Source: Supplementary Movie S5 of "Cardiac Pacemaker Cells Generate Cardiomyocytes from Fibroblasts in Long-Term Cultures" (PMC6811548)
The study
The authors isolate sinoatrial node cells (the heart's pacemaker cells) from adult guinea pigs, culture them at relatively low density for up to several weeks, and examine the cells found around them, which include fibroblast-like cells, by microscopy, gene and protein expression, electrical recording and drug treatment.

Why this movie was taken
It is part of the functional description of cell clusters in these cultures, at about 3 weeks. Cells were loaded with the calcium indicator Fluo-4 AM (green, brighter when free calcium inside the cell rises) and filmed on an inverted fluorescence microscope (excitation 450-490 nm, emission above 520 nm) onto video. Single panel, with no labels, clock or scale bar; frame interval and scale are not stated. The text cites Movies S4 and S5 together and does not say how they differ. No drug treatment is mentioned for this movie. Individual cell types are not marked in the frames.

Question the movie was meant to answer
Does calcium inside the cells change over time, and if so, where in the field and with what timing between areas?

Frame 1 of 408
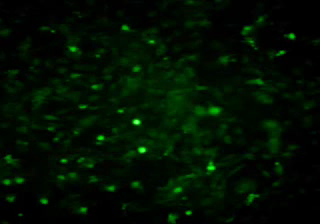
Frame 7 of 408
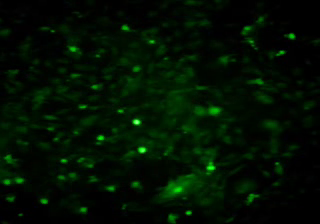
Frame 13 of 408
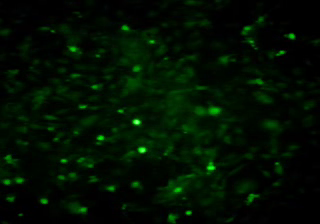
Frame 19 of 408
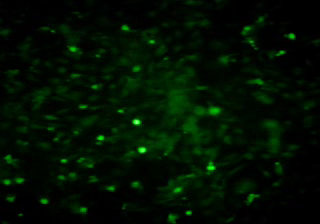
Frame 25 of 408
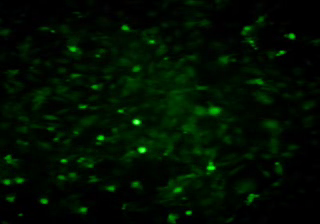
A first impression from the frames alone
Six pacemaker-like areas run at different steady rates in one cluster, and the fastest never captures its neighbours. Frames and notes: the areas repeat every 19.2 to 23.9 frames and their order rotates. The pair fires with the centre at 316, leads it by about five frames at 354, and fires while the centre is clearing calcium at 182. Known: in an electrically coupled node, unequal cells usually settle on one shared rhythm. Inference: gap-junction coupling between these areas is very weak or absent, even though they lie in one continuous-looking cell layer. The high pair directly adjoins the central sheet, so a functional boundary probably runs through apparently contiguous tissue. A cluster made of separate small pacemaker units was not predicted by the background.

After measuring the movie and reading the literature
Neighbouring heart-cell patches keep separate beats
In one field of a three-week culture of pacemaker heart cells, six patches beat at steady rates of which five are clearly different, and the fastest patch captured none of the other five, although the paper cites this movie as showing synchronous calcium signals.

What cannot be tested here comes first: no current, voltage, dye passage or cell markers were recorded, so gap-junction coupling and the nature of the cells between patches are inferred.

Electrically joined pacemaker cells normally settle on one rhythm. Movie S5, cited for synchronous calcium signals, contains six areas with five clearly distinct rates: 19.25 frames per beat (high pair), 19.94 (right), 22.16 (lower-left), 22.71 and 22.94 (far left and centre, not resolved from each other) and 23.87 (spindle). Of 15 pairs of areas, nine slide past each other by a full cycle or more, five by 0.35-0.8 cycle and one by only 0.15. The fastest area captured none of the other five. No frames are duplicated; a glitch at 180-181 does not create the rhythms.

In the three patches tested, mean timing differs by less than half a frame from end to end. The six territories do not overlap. If one area tugged another, its intervals should depend on the other's phase; 0 of 30 tests showed this. That is strong only for the high pair and centre, where a half-frame effect would be seen in 87-100% of trials. For the spindle driven by the centre it would be missed. Two similar-rate pairs also show runs of about eight beats at nearly constant phase, so brief locking is not excluded among the slower areas.

The pair and centre do not simply adjoin: both rhythms fade to almost nothing over a short stretch, roughly 8 pixels on the line sampled. Yet the closest gap is 4 pixels, resting fluorescence continues across it, and a weak centre signal reaches into the interval. Separate clusters divided by non-beating cells remain the simplest reading (68%); a boundary inside continuous beating tissue is a real rival (20%).

Two of the four other movies analysed agree: S4, with two distant areas and few beats, and S1, with a small island faster than the main cluster. S2 and S6 show one shared rhythm, and S2 includes an apparently separate area on that rhythm, which counts against a general rule.

The paper describes synchronised clusters, plots one trace, and in Fig S2 shows one driver cell in each of three subclusters. It does not mention unequal rates in the passages read. The nearest known result is imperfect synchronisation of single cells through a fibroblast; communities with different rates are described in the intact node. This is a new case of a known kind, and a correction to how the movie is cited. Dye transfer or dual patch clamp across the pair-centre gap, with connexin and troponin staining, would decide the cause.

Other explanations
1. Contiguous excitable tissue crossed by a functional low-coupling boundary (the first reader's view): about 20%. For: narrow gaps, unbroken resting fluorescence, weak centre signal in the interval. Against: a stretch of roughly 8 px with almost no beat of either rhythm; blur could explain the weak signal.
2. Weak coupling just outside or briefly inside the locking range, for the four areas of similar rate (lower-left, far left, centre, spindle): about 8%. For: phase plateaus in lower-left/far left and centre/far left; one early spindle beat at 145.4 followed by a long interval (21.5 then 26.0). Against: 0 of 30 phase tests significant, but these pairs were poorly powered or sampled only part of the cycle. The 117 px centre-far left separation makes coupling there less likely.
3. Display, compression or sampling artefact: under 2%. Different rates occur in the same frames and no frames repeat.
4. Motion or focus change: under 2%. Fast rise and slow decay; landmark drift was not measured.
5. Areas at different depths seen in projection: about 2%. No depth data; no mask overlap.

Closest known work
Nearest opened: PMC3123623 (passages). Two cardiomyocytes without contact beat independently; a fibroblast bridge synchronises them, with spells of lost synchrony. Same: separate rhythms and imperfect linking by fibroblasts. Differs: single cells on a chip. Left as new: multicellular patches in an adult nodal-cell culture at three weeks, five distinct rates in one field.
- PMC6811548 (source, opened): several pacemaker units, described as synchronised.
- PMC9780451 (passages opened): cites Bychkov 2020 for node communities firing at different rates with weak central coupling. Intact tissue and model. PMC9665107, the original, could not be opened.
- PMC9750028 (passages opened): model; unequal node cells share one rhythm over a wide coupling range.
- PMC13419512 (passages opened; later preprint): mouse node culture with partial desynchronisation at days 12-14; no regional periods.
- PMC4710702 (passages opened): at most 69% of sub-areas synchronised in stem-cell-derived clusters.
- PMC4452796 (search excerpt only): instability of spontaneous activity in neonatal monolayers.

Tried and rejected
- Repeated frames: none. Glitch at 180-181 masked in the regression, not in the onset times.
- Optical leakage joining pair and centre: cross-terms under 1%.
- Phase-dependent intervals: 0 of 30 tests, but sensitivity known for 4 only, and poor for spindle-by-centre. Large fitted amplitudes with far left and centre come from a narrow phase range.
- Withdrawn from my first draft: a 10-25 px silent strip (the plot supports roughly 8 px), within-patch timing 'on every beat' (means only), and 'no neighbour shifts another' for all pairs.
- S4 map failed, redone; S6 pipette segments gave no usable signal; S1 memory failure, rerun.
- Upper right limb, top and upper-left areas were rare or noisy and were not counted.
- No tool calls remained for further tests in this revision.

